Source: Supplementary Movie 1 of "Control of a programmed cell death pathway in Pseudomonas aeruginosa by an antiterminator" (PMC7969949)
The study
The authors ask how the regulator AlpA controls its target genes, including alpBCDE, in P. aeruginosa strain PAO1, and test whether a short sequence between the −35 and −10 elements of the alpB promoter matters.

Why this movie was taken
It compares, in one field, two strains mixed on an LB agarose pad. Red cells are PAO1 making mCherry, with a wild-type alpB promoter. Cells without red, seen as dark rods in phase contrast, are PAO1 GFP carrying six point mutations in that promoter sequence (PalpBABE6); GFP does not appear to be displayed. Both carry a plasmid making the C-terminal domain of AlpR (AlpR-CTD) when IPTG is present (5 mM, in the pad); AlpR-CTD inactivates the repressor AlpR, so alpA is expressed. Single panel, phase contrast with red overlay, 100× objective, 37 °C. Images were taken every 5 min for 6 h; the file has 67 frames and no clock was seen in the frames checked. The scale bar, bottom right, has no legible value.

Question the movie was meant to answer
While AlpR-CTD is being made, what happens over time to cells with the wild-type alpB promoter and to cells with the mutated one?

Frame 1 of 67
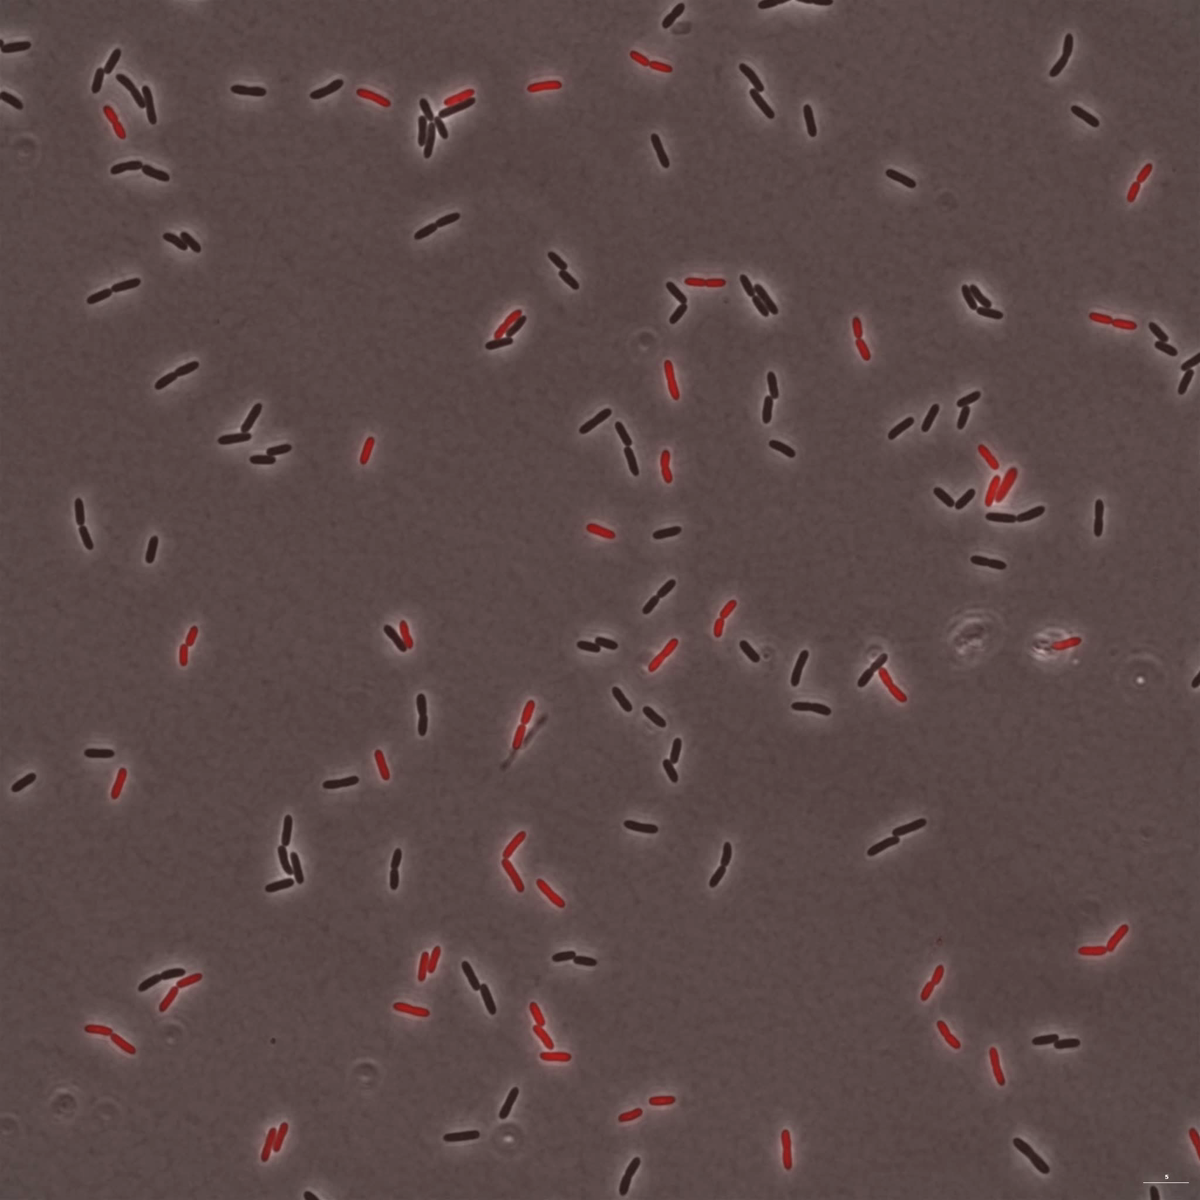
The movie follows a self-lysis circuit in *Pseudomonas aeruginosa*, with two strains growing side by side. In earlier work, DNA damage made the repressor AlpR cleave itself, freeing alpA for transcription. AlpA then bound an element between the −35 and −10 boxes of the alpB promoter and loaded onto RNA polymerase, so that the enzyme read through a terminator into alpBCDE (PMC9371919). The response killed the subset of cells in which it was switched on by lysis. Here AlpR-CTD bypasses the damage signal, probably by pairing with intact AlpR and spoiling its DNA binding. Both strains should therefore make AlpA; the mutant tests whether six bases in the alpB promoter are needed to pass that signal on to alpBCDE and decide the cell's fate.

At the start, nearly all cells of both genotypes are intact and look healthy. Wild-type cells, marked by mCherry, and unmarked mutants, somewhat more numerous, are smooth, phase-dense rods, so their envelopes still hold in a concentrated cytoplasm. Many have a mid-cell constriction or lie as end-to-end or V-shaped pairs, showing that both strains have been dividing recently. One pale, ghost-like rod beside an mCherry pair may be an already emptied cell, or one out of focus, so a little background death cannot be excluded. IPTG is in the pad, but no strain difference in shape or integrity is visible yet; AlpR-CTD, AlpA and the Alp proteins presumably need time to accumulate.

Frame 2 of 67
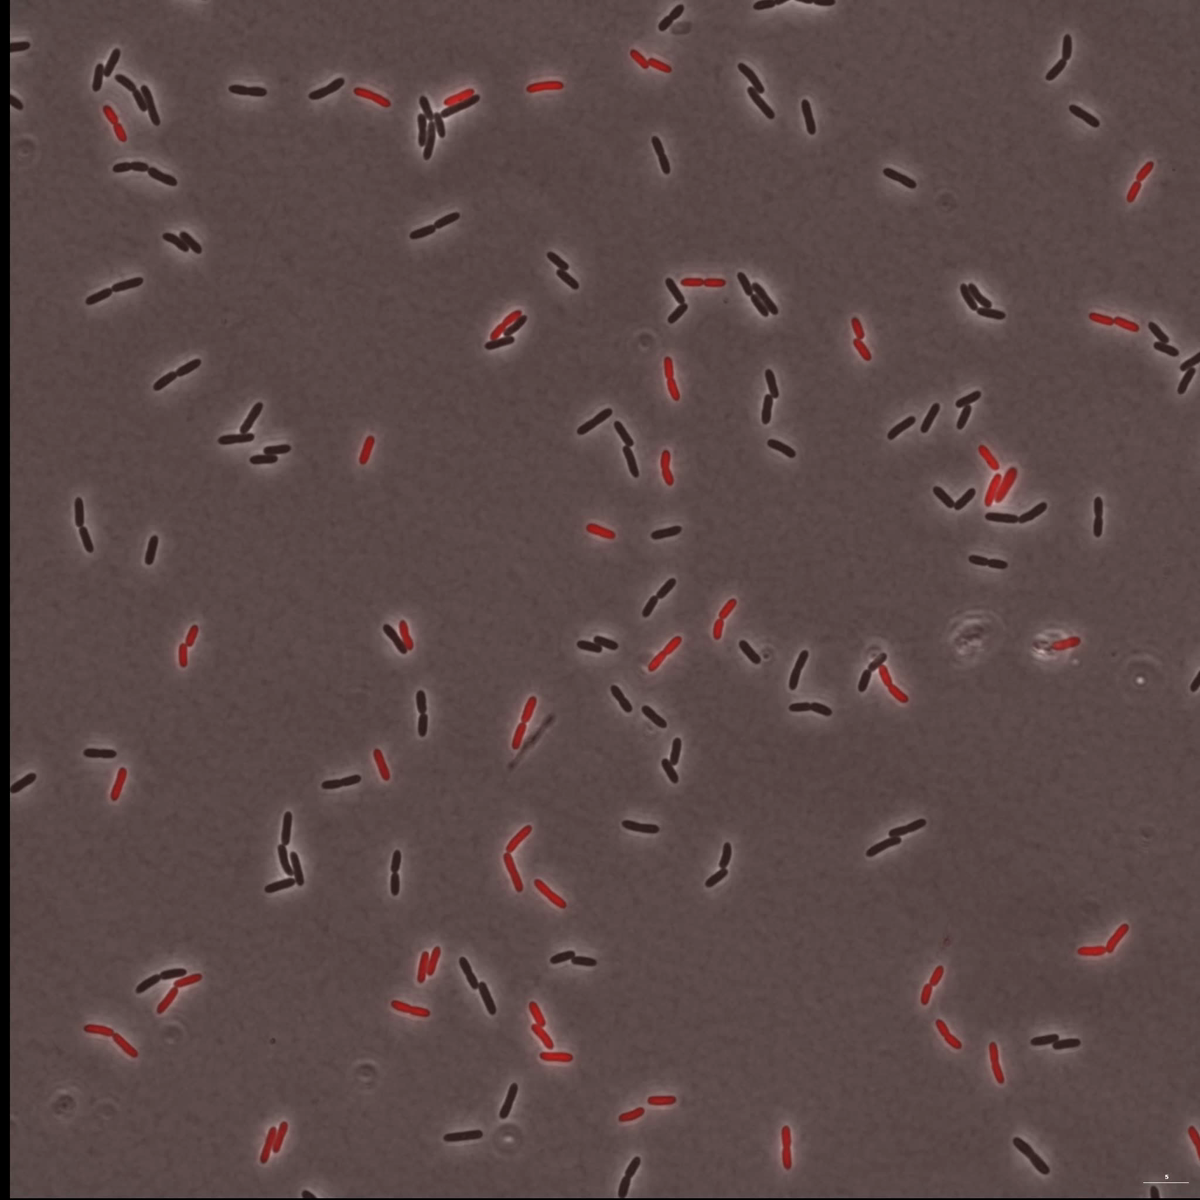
Both strains are still growing and progressing through division, with no sign yet that the Alp program is harming either. Over about five minutes, many mCherry wild-type cells and unmarked mutants lengthen slightly. Mid-cell waists become clearer in some rods of both genotypes, which fits inward growth of the septal wall at the division site. All the cells that can be followed stay phase-dense and rod-shaped, so I see no lysis, swelling or loss of mCherry.

The lack of a difference does not mean that induction has failed. AlpR-CTD must first accumulate and disable AlpR; then AlpA must be made and act at the alpB promoter. Any Alp products already present are probably below a harmful level.

The pale rod beside the mCherry pair has shifted and now looks thinner and straighter, without regaining density. An empty envelope loosely held on the pad is plausible, but a cell tilted out of focus remains possible.

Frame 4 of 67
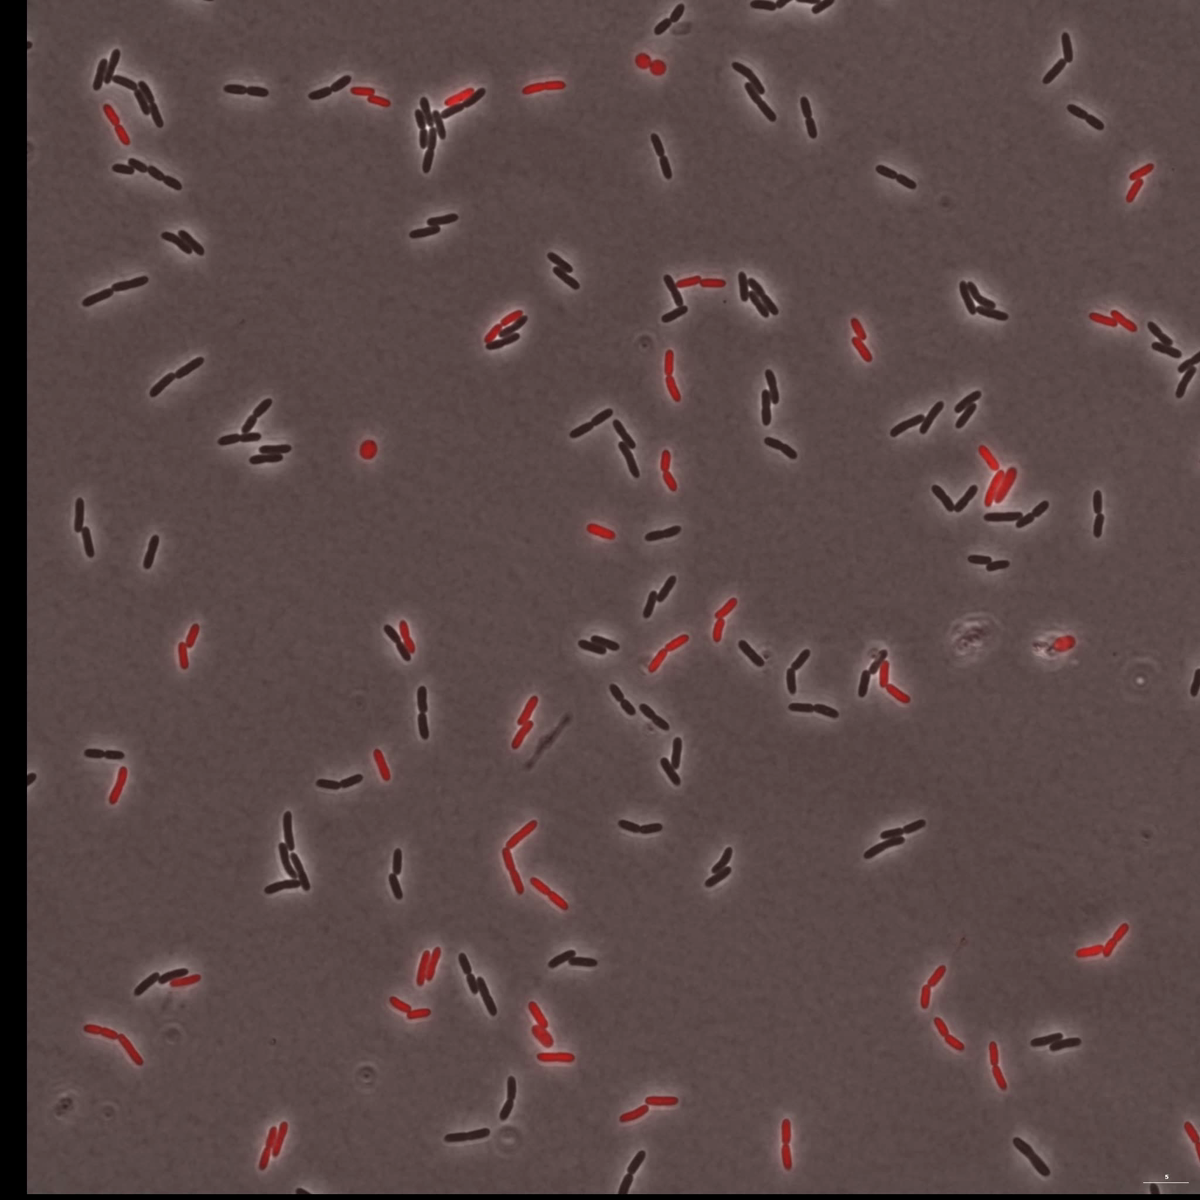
The first wild-type cells are now failing, probably because the Alp program has reached a lethal level in the fastest responders. In one mCherry sister pair, one cell rounds up first and the other follows about five minutes later. A single mCherry rod also becomes a sphere, and another beside the debris is shortening and rounding. Losing rod shape implies that the peptidoglycan wall no longer constrains the cell. The spheres keep their mCherry, so their inner membranes still hold. A wall-degrading enzyme reaching the peptidoglycan is a plausible cause, but it cannot be identified here.

One mCherry cell touching a mutant pair has vanished, leaving a faint residue and no mCherry, which fits lysis and release of its contents. Its sister stays rod-shaped, so timing varies even between close relatives.

Most wild-type cells still look healthy, and mutants keep elongating and separating without any rounding, including those touching the lysed cell. That argues against a general pad effect, though affected cells are still few.

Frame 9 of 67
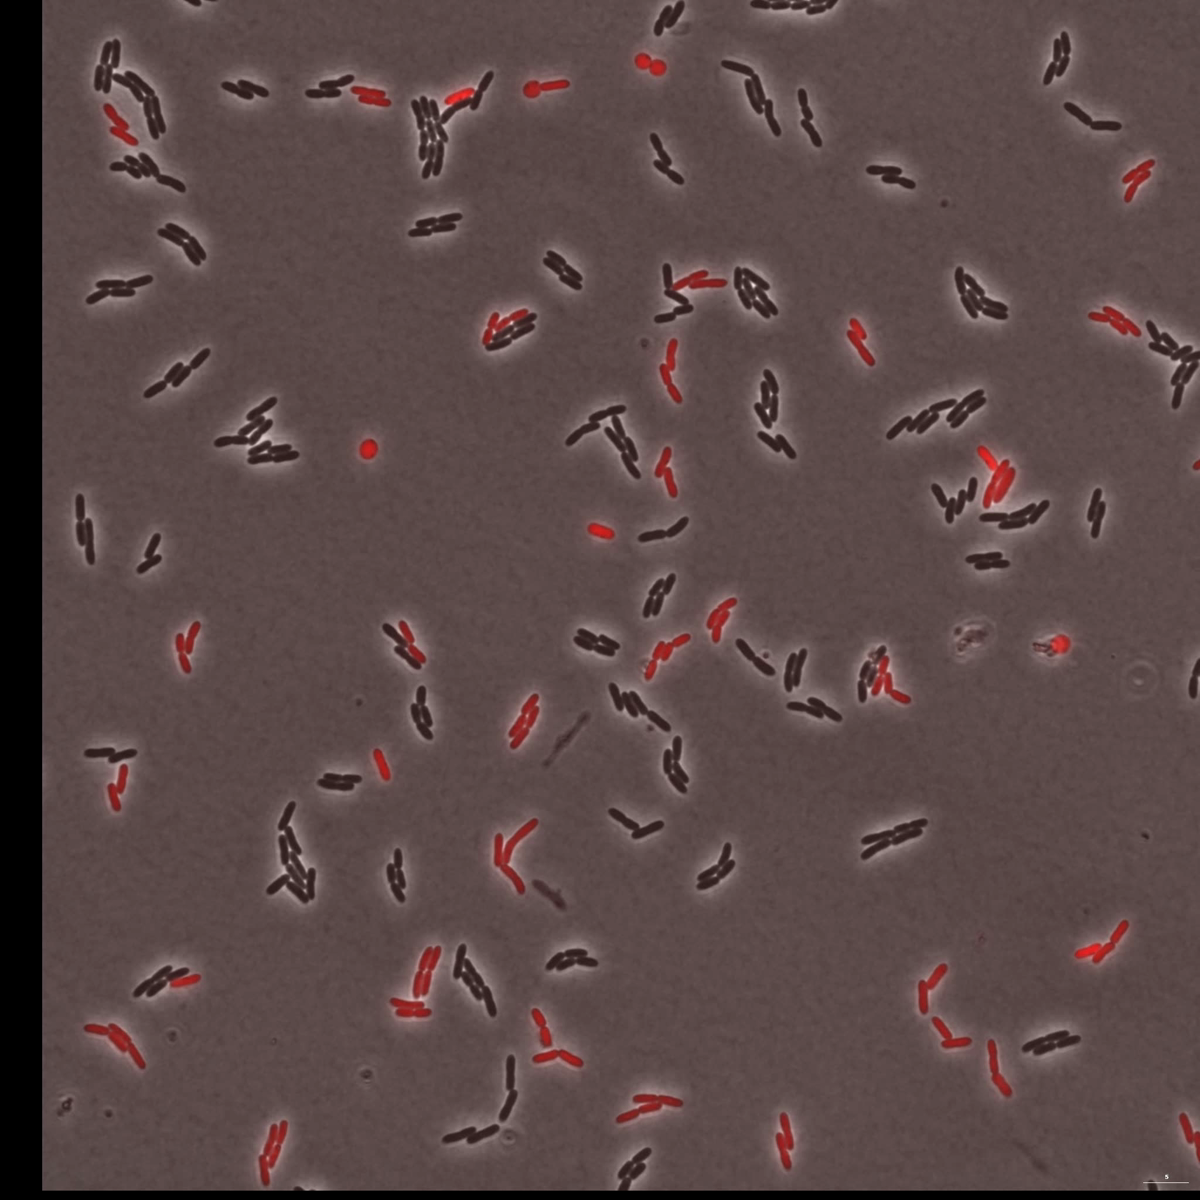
The Alp program is now splitting the wild-type population, with a few more cells dying, some apparently arrested and many still dividing. One sister of an mCherry pair rounds up late in this 25 min interval while the other stays a rod. A sphere that formed early in another cluster holds its mCherry for about 20 min and then vanishes, so a rounded cell's membrane can outlast its wall before bursting. Other spheres still persist.

A second route skips the sphere. A constricting mCherry cell loses its marker and density within about five minutes, leaving a pale rod-shaped envelope; its membrane probably leaked while the wall still held shape. This strengthens the empty-envelope reading of the pale rod seen at the start.

Several intact mCherry rods barely lengthen and some brighten, perhaps because growth no longer dilutes the protein. Most mutants keep growing into compact groups of about four, but one isolated unmarked rod with a shallow waist takes the rod-emptying route, turning into a faint ghost within five minutes. It had lengthened only about 7% in the first 20 min, while the mutants together gained about 40% in area, so it had nearly stopped growing before it emptied. Mutant death is therefore rare rather than absent.

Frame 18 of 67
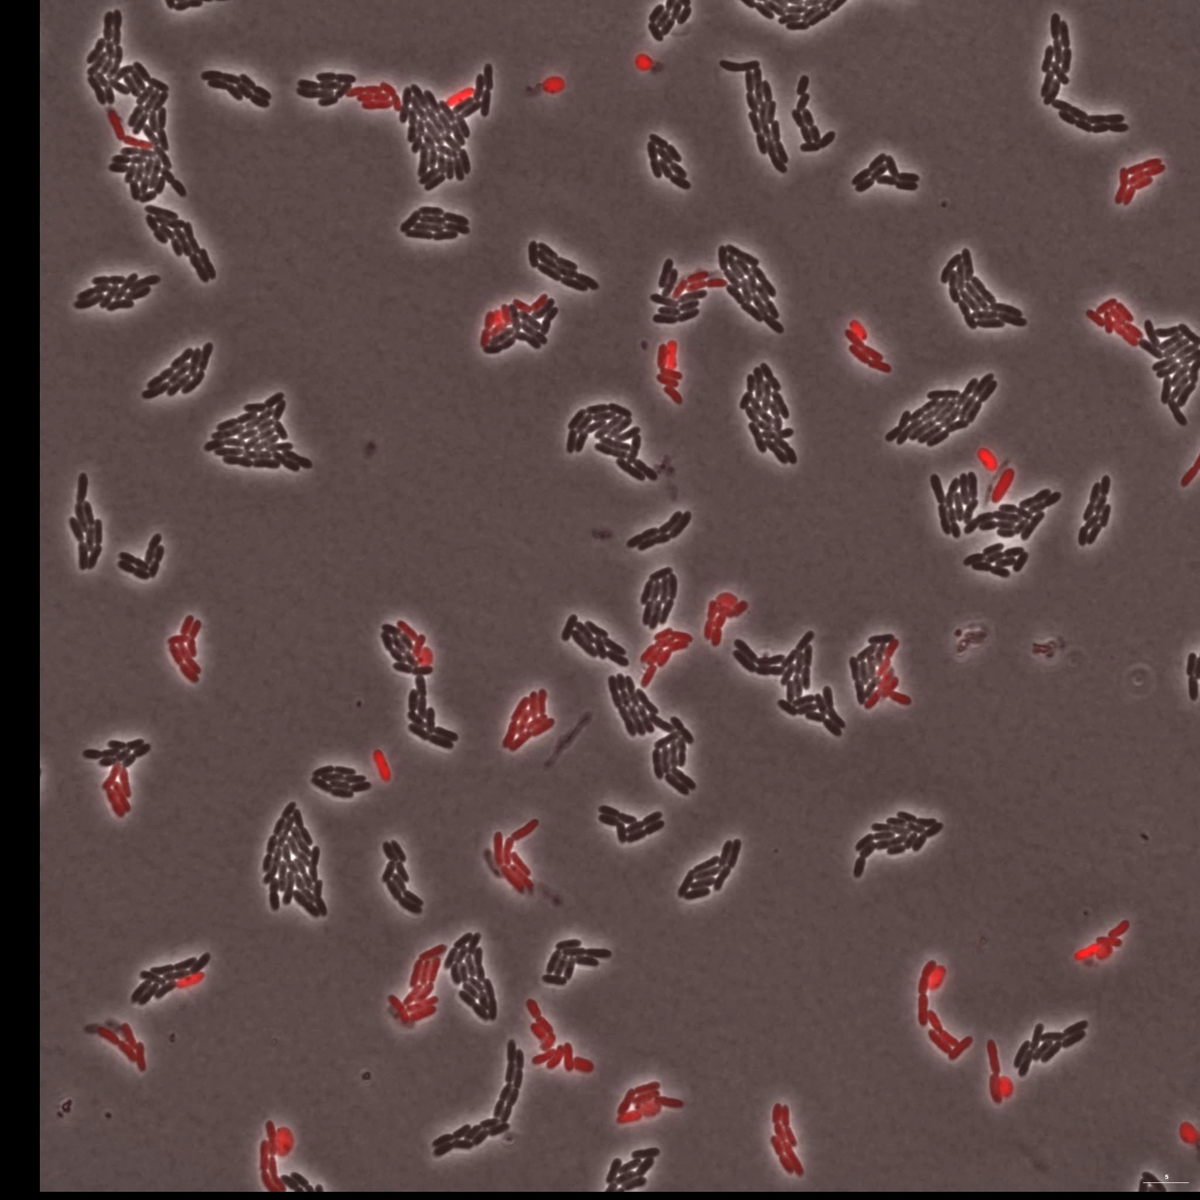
The Alp program is now overtaking wild-type growth. Over about 45 min, mCherry cells round up or empty as rods in many separate clusters, while mutants roughly double their cell number, with no rounding that I can see. Mutants touching dying neighbours keep dividing, so the released contents are not generally toxic. This fits AlpA being unable to switch on alpBCDE through the altered promoter, though AlpA itself is not visible.

One sister pair takes both routes: the upper cell rounds, the lower loses its mCherry and fades as a rod, and the sphere lasts another 25 min or so before collapsing to debris. The order of wall and membrane failure thus varies between cells of one lineage. In another family, two abutting sisters swell together with a faint line still between them, and five minutes later form one large rounded body without it. Their shared septum probably failed along with the side walls, letting the two cells merge.

Sphere survival is uneven: an isolated one bursts 25–30 min after rounding, whereas in the first pair to round one cell collapses only after about 70 min and the other persists. A few bright mCherry rods barely lengthen, suggesting growth arrest before lysis, yet some wild-type clusters still gain cells. Differences in AlpR-CTD dose probably spread the timing.

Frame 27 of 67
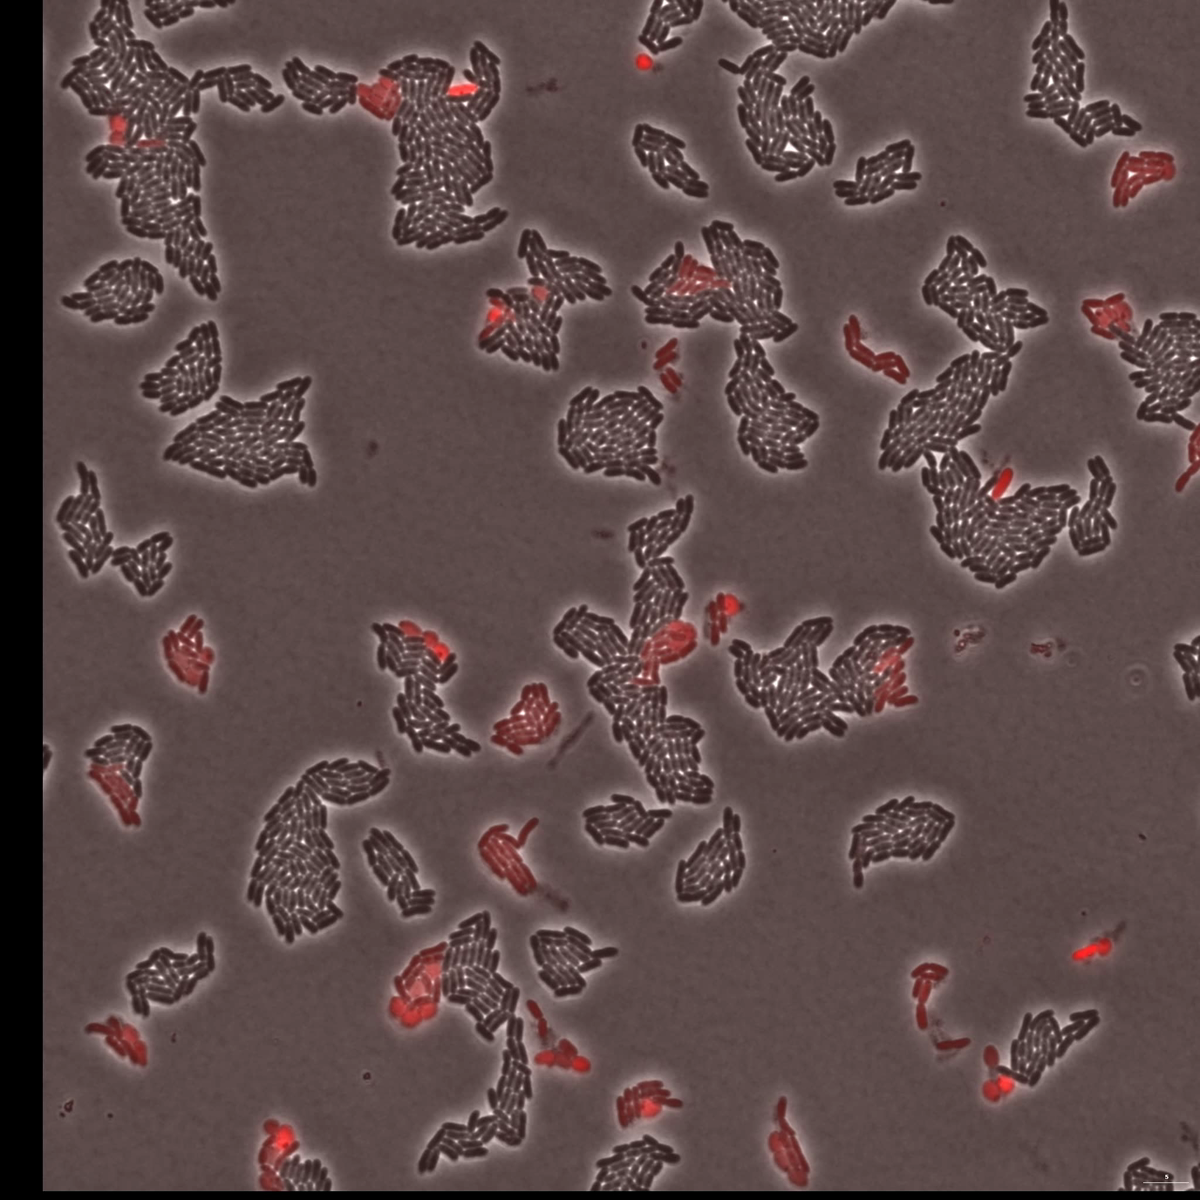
Wild-type growth is now being cancelled by lysis, while the mutants, spared the lethal output, roughly double again in 45 min and their microcolonies begin to merge. Some mCherry clusters still add rods, but many now hold several rounded cells at once. Shared inheritance of similar AlpR-CTD and Alp protein levels might bring relatives to the threshold close together, though neighbouring rods stay intact.

Survival after damage varies widely. One isolated sphere keeps its mCherry throughout, another collapses to debris after more than 30 min, and a third disappears within about 10 min, leaving its rod-shaped relatives behind. Wall failure therefore does not set a fixed time to membrane rupture.

A bright mCherry rod surrounded by expanding mutants neither grows nor lyses for the whole interval, strengthening the case for arrest before death. Another bright, isolated rod vanishes, leaving a faint remnant. Mutants beside these deaths keep dividing without visible rounding, so protection still tracks the altered promoter.

